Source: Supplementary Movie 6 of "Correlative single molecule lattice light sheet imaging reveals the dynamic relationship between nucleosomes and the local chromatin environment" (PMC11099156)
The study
The authors track single nucleosomes in living cells by lattice light sheet microscopy while imaging the surrounding chromatin, to relate nucleosome motion to local chromatin density.

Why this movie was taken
It is a methods movie showing how one chromatin image is processed. It shows one nucleus, most likely a live, untreated Cos7 cell expressing HaloTag-histone H2B labelled with Janelia Fluor 525 (cell line and treatment are not stated for this movie). Grey levels report H2B, i.e. chromatin. A title names the step shown: it opens on "Raw data" and ends on "CD Classification", where colours mark chromatin density classes (no colour key visible). The described pipeline sums 25 frames of 20 ms per plane, deskews, deconvolves and classifies stacks of 11 planes 250 nm apart. T (ms) and Z (nm) labels give exposure time and depth; playback is not continuous real time. No scale bar; voxels are about 110 nm laterally.

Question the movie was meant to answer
How does the image of the nucleus change at each processing step, and how is its area divided into density classes?

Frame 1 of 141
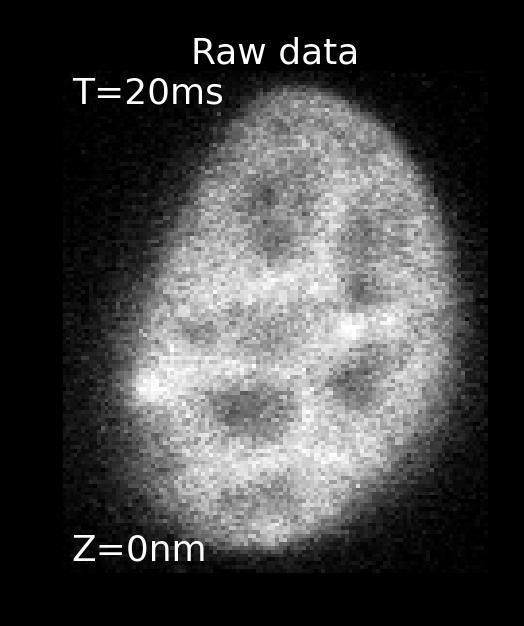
This is the nucleus of a single cell, probably Cos7, caught in interphase: H2B fills an intact, smooth-edged oval, with no condensed mitotic chromosomes. H2B is a core histone, so its signal reports how many nucleosomes, and hence how much DNA, occupy each small volume.

Chromatin in such nuclei is known to be packed unevenly. Compact, mostly silent heterochromatin tends to gather at the lamina and around nucleoli, while looser, gene-rich euchromatin lies between, and nucleosomes generally move less where packing is tight. The study asks how that motion depends on local density, so it first needs a density map, which this movie builds.

Here chromatin is already visibly uneven. Several rounded, H2B-poor regions are probably nucleoli, which are rich in RNA and protein but poor in DNA, although no nucleolar marker confirms this. H2B-rich chromatin runs between them, with one compact focus beside a probable nucleolus and another at the nuclear edge, both plausibly heterochromatin. The H2B-poor regions keep some signal, perhaps partly from chromatin above or below the plane. One 20 ms exposure collects few photons, so the pixel-to-pixel grain is mostly noise; only the broader domains can be read as chromatin organisation.

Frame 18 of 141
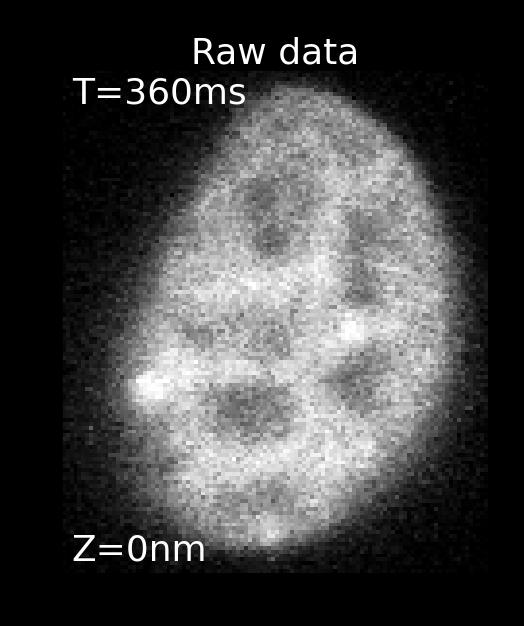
The chromatin keeps the same large-scale arrangement over these 340 ms. The two compact foci, the H2B-rich tracts and the H2B-poor probable nucleoli all hold their positions to within about half a voxel, roughly 50 nm, while the grain reshuffles from exposure to exposure, which supports reading it as mostly noise.

This stability fits how chromatin behaves as a tethered polymer. In other live human cells, single nucleosomes jiggle by roughly 100 nm in a few tenths of a second and stay within a radius of about 140 nm, held back by the fibre they sit on and by neighbouring contacts (PMC6504897). That is about one voxel here. Nucleosomes inside one domain appear to move partly together in such cells, so neighbours need not cancel each other out; the stillness of the domains says only that any motion shared across a whole domain was smaller than these images can resolve. Domains usually rearrange over seconds or longer, and most H2B stays bound to DNA for far longer than this.

One finer feature recurs: the probable nucleolus nearest the narrower nuclear end looks lobed, with weak H2B signal between its darker parts. This could be chromatin reaching between the lobes, or chromatin from above or below.

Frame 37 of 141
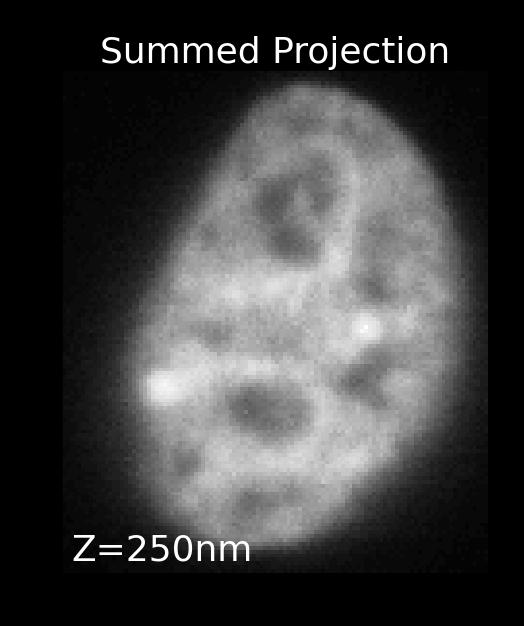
The chromatin held its arrangement through the whole half second: with 25 exposures summed, the grain fades but the compact foci, H2B-rich tracts and probable nucleoli stay distinct. Had these domains moved by several voxels, the sum would have smeared them; smaller jiggling is averaged in.

The view then steps to a second plane, 250 nm away, so the new differences mainly reflect depth. Structures shift sideways together, probably shear awaiting deskewing rather than chromatin motion. The lobed probable nucleolus is real structure: at Z=0 its H2B-poor lobes surround a small H2B-containing core, and at 250 nm they look larger and more continuous, bordered by an H2B-rich band. That band is plausibly perinucleolar heterochromatin, and the core may be chromatin reaching inside, although out-of-plane signal could contribute. The elongated probable nucleolus beside it becomes fainter, as if this plane leaves its bulk. Both compact foci persist, so they probably span both planes, within the limits of axial blur.

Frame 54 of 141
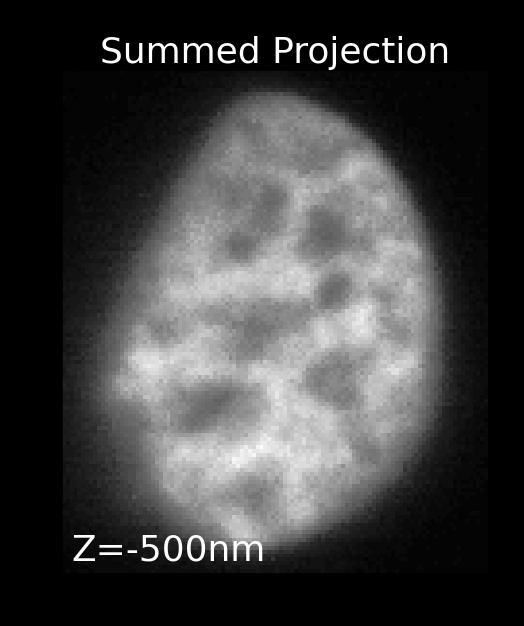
Nothing here shows the chromatin moving: the view travels through the nucleus in depth, and on returning to -500 nm it shows the same arrangement. The whole nucleus shifts steadily sideways, by about 0.4 µm per 250 nm step, supporting the earlier reading of shear.

The depth series shows chromatin organised as three-dimensional bodies. The interior compact focus is clear from -250 to 500 nm and the edge focus from about 0 to 750 nm; both are unrecognisable at 1000 nm, and broader H2B-rich patches lie in their places at -500 nm. They are therefore local condensed domains, roughly a micrometre deep including axial blur. The lobed probable nucleolus is largest at 750 to 1000 nm and breaks into weak pockets by -500 nm, while the one toward the broader end spans at least 1.5 µm.

At -500 nm an H2B-rich network encloses many smaller H2B-poor pockets. I would now call only the large, deep regions probable nucleoli; small ones could be interchromatin spaces, such as those holding splicing speckles. At -1250 nm, an H2B-rich rim along one edge is plausibly lamina-associated heterochromatin.

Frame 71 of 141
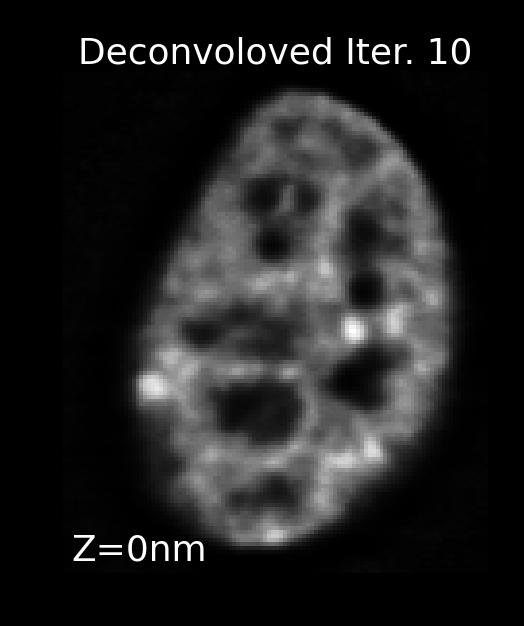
The chromatin itself has not changed. The view returns to Z=0, and ten rounds of deconvolution move blurred light back toward its likely source, so the same nucleus shows steeper differences in nucleosome density.

The large H2B-poor regions lose most of their residual signal, which suggests that much of it came from chromatin above or below. This fits nucleoli, from which most chromatin is excluded, though DNA-poor interchromatin spaces would look similar. Between the lobes of the lobed one, a thin H2B strand persists and sharpens, making real chromatin there more likely. The elongated region keeps patchy H2B, so it is probably crossed by looser chromatin or only grazed by this plane.

The broad H2B-rich tracts resolve into small clumps, and a thin, beaded rim borders the large region toward the broader end, plausibly perinucleolar heterochromatin. Both compact foci remain, roughly half a micrometre wide. The finest beads need caution, because iterative deconvolution can also sharpen noise into spots.

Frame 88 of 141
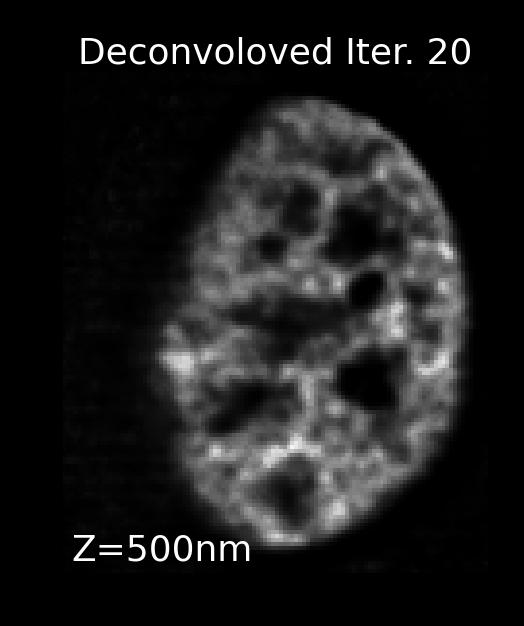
The nucleus shows no chromatin movement here; it is the same stack, processed further and then viewed 500 nm away. Ten more rounds of deconvolution only slightly sharpen the Z=0 chromatin, so its main domains do not depend on the exact iteration count, though this does not prove that the finest beads are real.

This 500 nm plane matches the earlier summed plane at -500 nm rather than the one at 500 nm, so the depth labels run the opposite way after deconvolution. The small round and triangular H2B-poor regions now stay in place between depths, confirming that the earlier sideways drift was shear. They are probably continuous DNA-poor bodies or channels through this depth. In contrast, the large region toward the broader end narrows to an oblique cleft, with H2B-rich chromatin around it, as expected near a nucleolar margin or a groove in its surface.

The interior compact focus is absent here, as it was in the matching summed plane. The focus at the nuclear edge has faded too, and another H2B-rich patch about a micrometre farther along the same edge takes over, so this side probably carries two dense domains, though one slanting body would look similar.

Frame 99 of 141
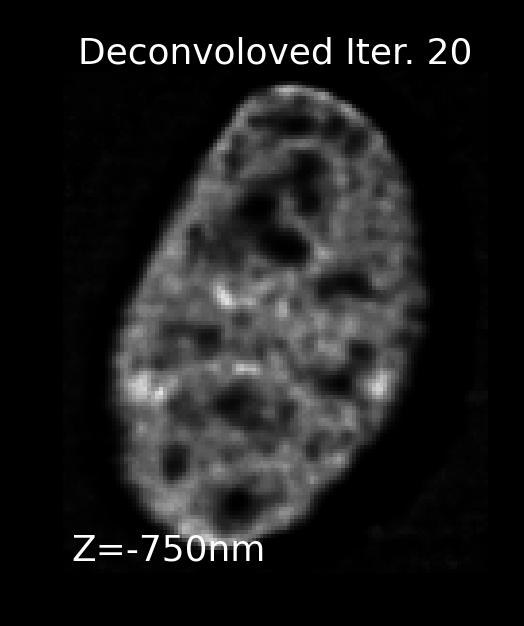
The chromatin has not moved; the scan now passes through most of the deconvolved nucleus and shows how its domains are closed off in depth. The large H2B-poor chamber toward the broader end is a cleft at 500 nm, is round with a thin H2B-rich rim at -250 nm and fills with patchy H2B by -750 nm. This fits a nucleolus in a perinucleolar chromatin shell better than an open channel.

Its darker, triangular neighbour is sharp from 500 to -250 nm but is capped by chromatin that contains two compact foci at 1000 nm and becomes, at 1250 nm, the broadest intensely H2B-rich patch seen so far, more than a micrometre across. A bright H2B rim lines the nearby nuclear edge there, plausibly obliquely cut lamina-associated heterochromatin. The outermost plane is the least reliable after deconvolution, but both patch and rim were already visible in the summed images.

The edge focus seen at Z=0 spans 0 to -750 nm, whereas the interior one peaks near -250 nm and is gone by -750 nm. The lobed probable nucleolus is large at -250 to -750 nm. Both long nuclear edges shift the same way while interior pockets stay aligned, so these tilted planes probably cut a flattened nucleus at a slant.

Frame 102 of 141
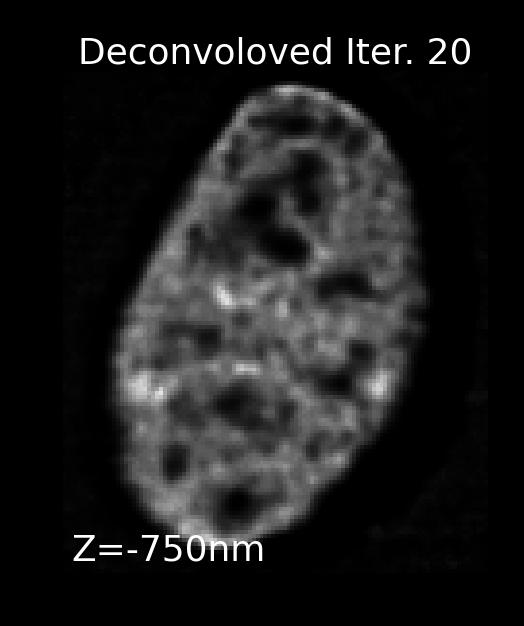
The chromatin shows no change: the view visits the outermost planes on this side and returns to -750 nm with the same arrangement. Those planes do add to the architecture. At -1250 nm one long side of the nucleus carries a broad H2B-rich band, which narrows toward -750 nm. An obliquely cut layer of peripheral, probably lamina-associated heterochromatin would look like this, supporting a slanted cut through the nucleus, although deconvolution is least reliable in the outermost plane.

Toward the broader end, a thin, beaded H2B-rich arc borders an H2B-poor body from -1250 to -750 nm, plausibly a perinucleolar shell. The depletion inside it weakens outward: H2B signal in its middle is about half the nuclear median at -750 nm but about four-fifths of it at the two outer planes. That is what a closing chamber would show, with chromatin filling in and some axial blur.

The compact edge foci fade within 250 nm below -750 nm, whereas a bright interior focus beside the lobed probable nucleolus continues to -1250 nm, shifting in position. That nucleolus separates into distinct pockets there.

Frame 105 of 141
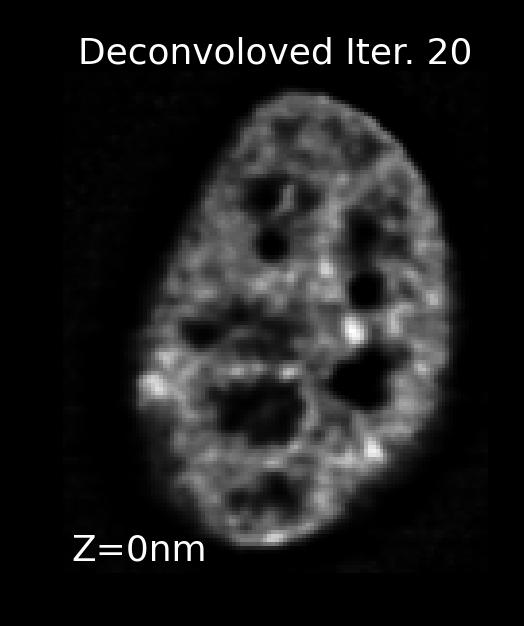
The chromatin shows no movement: the view climbs from -750 nm back to the middle plane, and the same domains reappear where earlier passes placed them. The interior compact focus is absent at -750 nm, appears at -500 nm, and is bright at -250 and 0 nm. It sits in the chromatin bridge between a round H2B-poor body and a triangular one that both open up toward 0 nm. This is plausibly a small heterochromatin domain against nucleoli or other DNA-poor compartments.

The thin H2B strand inside the lobed probable nucleolus recurs from -500 to 0 nm, as do several beads bordering the chamber toward the broader end. Such recurrence makes real chromatin strands and a perinucleolar shell more likely than sharpened noise, though axial blur links neighbouring planes.

Compact foci lie on opposite nuclear edges. On the edge nearer the triangular body, one focus at -750 and -500 nm gives way by 0 nm to another nearly two micrometres farther along the rim, so the periphery carries several separate dense domains.

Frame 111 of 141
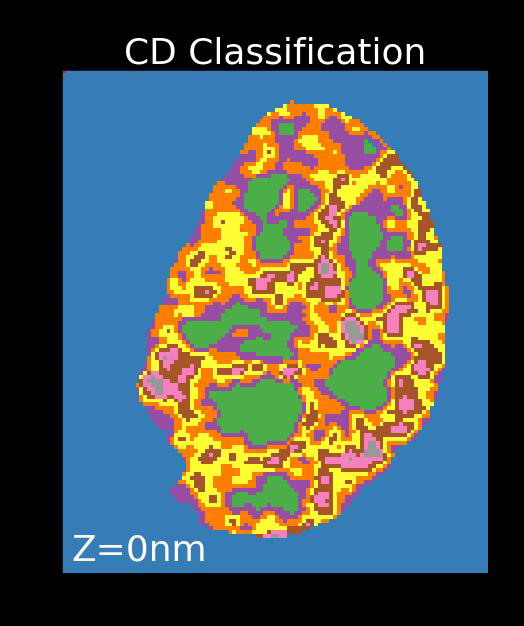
The chromatin is unchanged in this same middle plane, but its H2B signal is now sorted into what appear to be seven density classes. With no key, I infer their order by matching them to the deconvolved image. The sparsest class fills the probable nucleoli and other DNA-poor compartments, while the densest is confined to tiny cores in the compact foci: beside the triangular H2B-poor body, at opposite nuclear edges, and in a small interior spot. Most of the area is intermediate, as expected if heavily compacted chromatin is rare.

The classes are nested, so density grades from foci into surrounding chromatin, though optical blur would also produce such shells. The thin low-density margin at the nuclear edge is therefore probably partial signal, not open chromatin at the lamina. The strand inside the lobed probable nucleolus reaches an intermediate class, but the patchy elongated region largely joins the sparsest. The classes thus report relative nucleosome density, not compartment identity or gene activity.

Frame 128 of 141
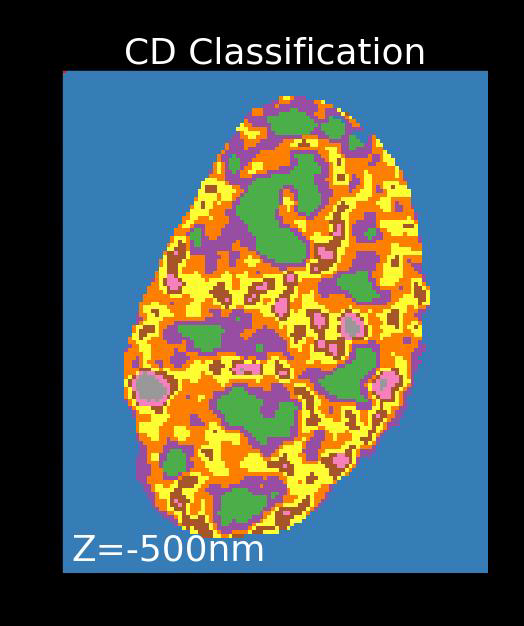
The chromatin has not moved; the scan steps through the classified stack in depth, and 250 nm looks the same on both passes. Its density classes form three-dimensional domains. The compact focus beside the triangular H2B-poor body keeps a densest-class core at 0 and -500 nm, but only the next class down at 250 nm, while an edge focus has a larger, rounder core at -500 nm. These are plausibly compact heterochromatin bodies, though axial blur stretches them.

The densest class is most extensive at 1250 nm. There it forms an interior patch of about 1 µm² where the triangular body has closed, plus strips along the nearby nuclear edge, and it takes up about 4% of the nuclear area, against at most about 1.6% in the other planes scanned. Heterochromatin packed against the nuclear surface would fit, but this end plane is the least reliable.

The lobed probable nucleolus appears as three separate pockets at 250 nm and one C-shaped body at -500 nm, where its inner strand joins the surrounding chromatin at the open side. This favours an infolding of chromatin over an isolated island. The elongated region is a broad sparse body at 250 to 750 nm and shrinks by -500 nm, so its patchiness at Z=0 probably reflects its margin.

At 1000 nm, low-density classes widen along one side, probably partial signal where the nucleus slopes away, not decompaction.

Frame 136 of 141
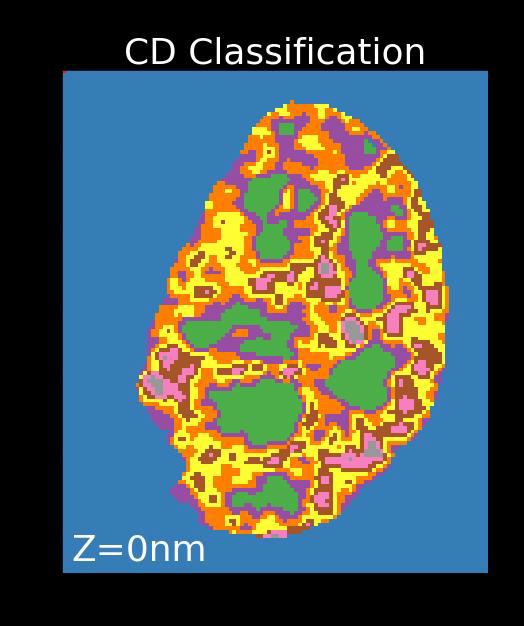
The chromatin has not moved; the scan visits the outermost classified planes on this side and climbs back to Z=0, giving the same map at -750 nm on both passes. The densest chromatin forms separate bodies at different depths. The focus beside the triangular H2B-poor body has a densest-class core from -500 to 0 nm but none at -750 nm, whereas another, next to the lobed probable nucleolus, has one only from -750 to -1250 nm. These are plausibly distinct heterochromatin domains.

The chamber toward the broader end is widest at -250 to 0 nm and leaves only small sparsest-class pockets by -1000 nm, which supports its closing on this side. The lobed nucleolus's inner strand is cut off by the sparsest classes at 0 nm but joins outside chromatin at -500 nm, supporting an infolding.

At -1250 nm, dense classes line one long side, fitting obliquely cut lamina-associated chromatin; sparse classes opposite may be partial signal.

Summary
This interphase nucleus packs its DNA unevenly, and H2B signal reports where nucleosomes are crowded. H2B-rich tracts and compact foci, plausibly heterochromatin, surround H2B-poor bodies that are probably nucleoli or other DNA-poor compartments. In other live cells, tethering to the chromatin fibre and neighbouring contacts keep nucleosomes within about 140 nm (PMC6504897), so domains can persist while individual nucleosomes jiggle.

Real time covers only the 25 exposures at the first plane, from 20 to 500 ms (frames 1 to 25). The large domains kept their places to within about 50 nm; smaller motion could not be seen. Everything later is the same chromatin viewed by depth or reprocessed: summed planes (frames 31 to 61), deconvolution (from frame 62; 10 rounds at frame 71, 20 by frame 81) and density classes (from frame 111).

In depth, the foci proved to be separate bodies at different levels, and the H2B-poor regions closed, split or branched. The classified map shows density grading from sparse interiors to small, rare, dense cores, with one larger dense patch and dense edge strips in the outermost plane at 1250 nm.

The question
The movie answers this partly. Summing removes the exposure grain and leaves the domains intact (frames 1 to 37). Deskewing cuts the sideways drift from about 0.4 µm per 250 nm step to 0.1 µm or less, and the depth labels then run the opposite way (frame 54 matches frame 88). Deconvolution empties the H2B-poor bodies, the large chamber falling from about 80% to about 12% of the nuclear median, and resolves tracts into clumps, strands and foci, with little change from 10 to 20 rounds. Classification divides the nucleus into seven nested classes, whose order follows H2B signal: at Z=0 the sparsest covers about 17% of the area and fills the H2B-poor bodies, the three middle classes cover about 58%, and the densest about 1%. The densest stays at or below about 1.6% elsewhere except at 1250 nm, where it reaches about 4%.

There is no key. No thresholds or nucleosome tracks are shown, so density cannot be related to motion here.

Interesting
First, an H2B-containing strand enters the lobed probable nucleolus. It is isolated at 0 nm but joins outside chromatin at -500 nm, so it may be an infolding, perhaps carrying ribosomal or silent DNA; nucleoli are known to contain condensed chromatin (PMC5708645). I am fairly confident in the strand, less in its identity. A live nucleolar marker such as NPM1, then DNA FISH for rDNA, would test it.

Second, many of the densest cores sit at the nuclear edge and some near H2B-poor bodies, as centromeric or other constitutive heterochromatin anchored there would. In this one nucleus, though, cores lay within 1 µm of the edge only slightly more often than random chromatin positions (58% against 44%), no closer to H2B-poor bodies than chance, and the largest dense patch is interior. Confidence in preferred placement is therefore low, as it is in identity. Labelling CENP proteins, H3K9me3 and lamin B1 in many nuclei, against randomised positions, would test it.

Third, dense chromatin borders the large chamber in beads rather than a continuous shell, so perinucleolar heterochromatin may attach at discrete sites. The main bright and dim stretches are already present in the summed image and several recur at neighbouring depths, so deconvolution exaggerated the beads but did not create all of them. Confidence is moderate in the unevenness, low in its meaning. Repeat stacks and super-resolution imaging with NPM1 and H3K9me3 would separate these possibilities.

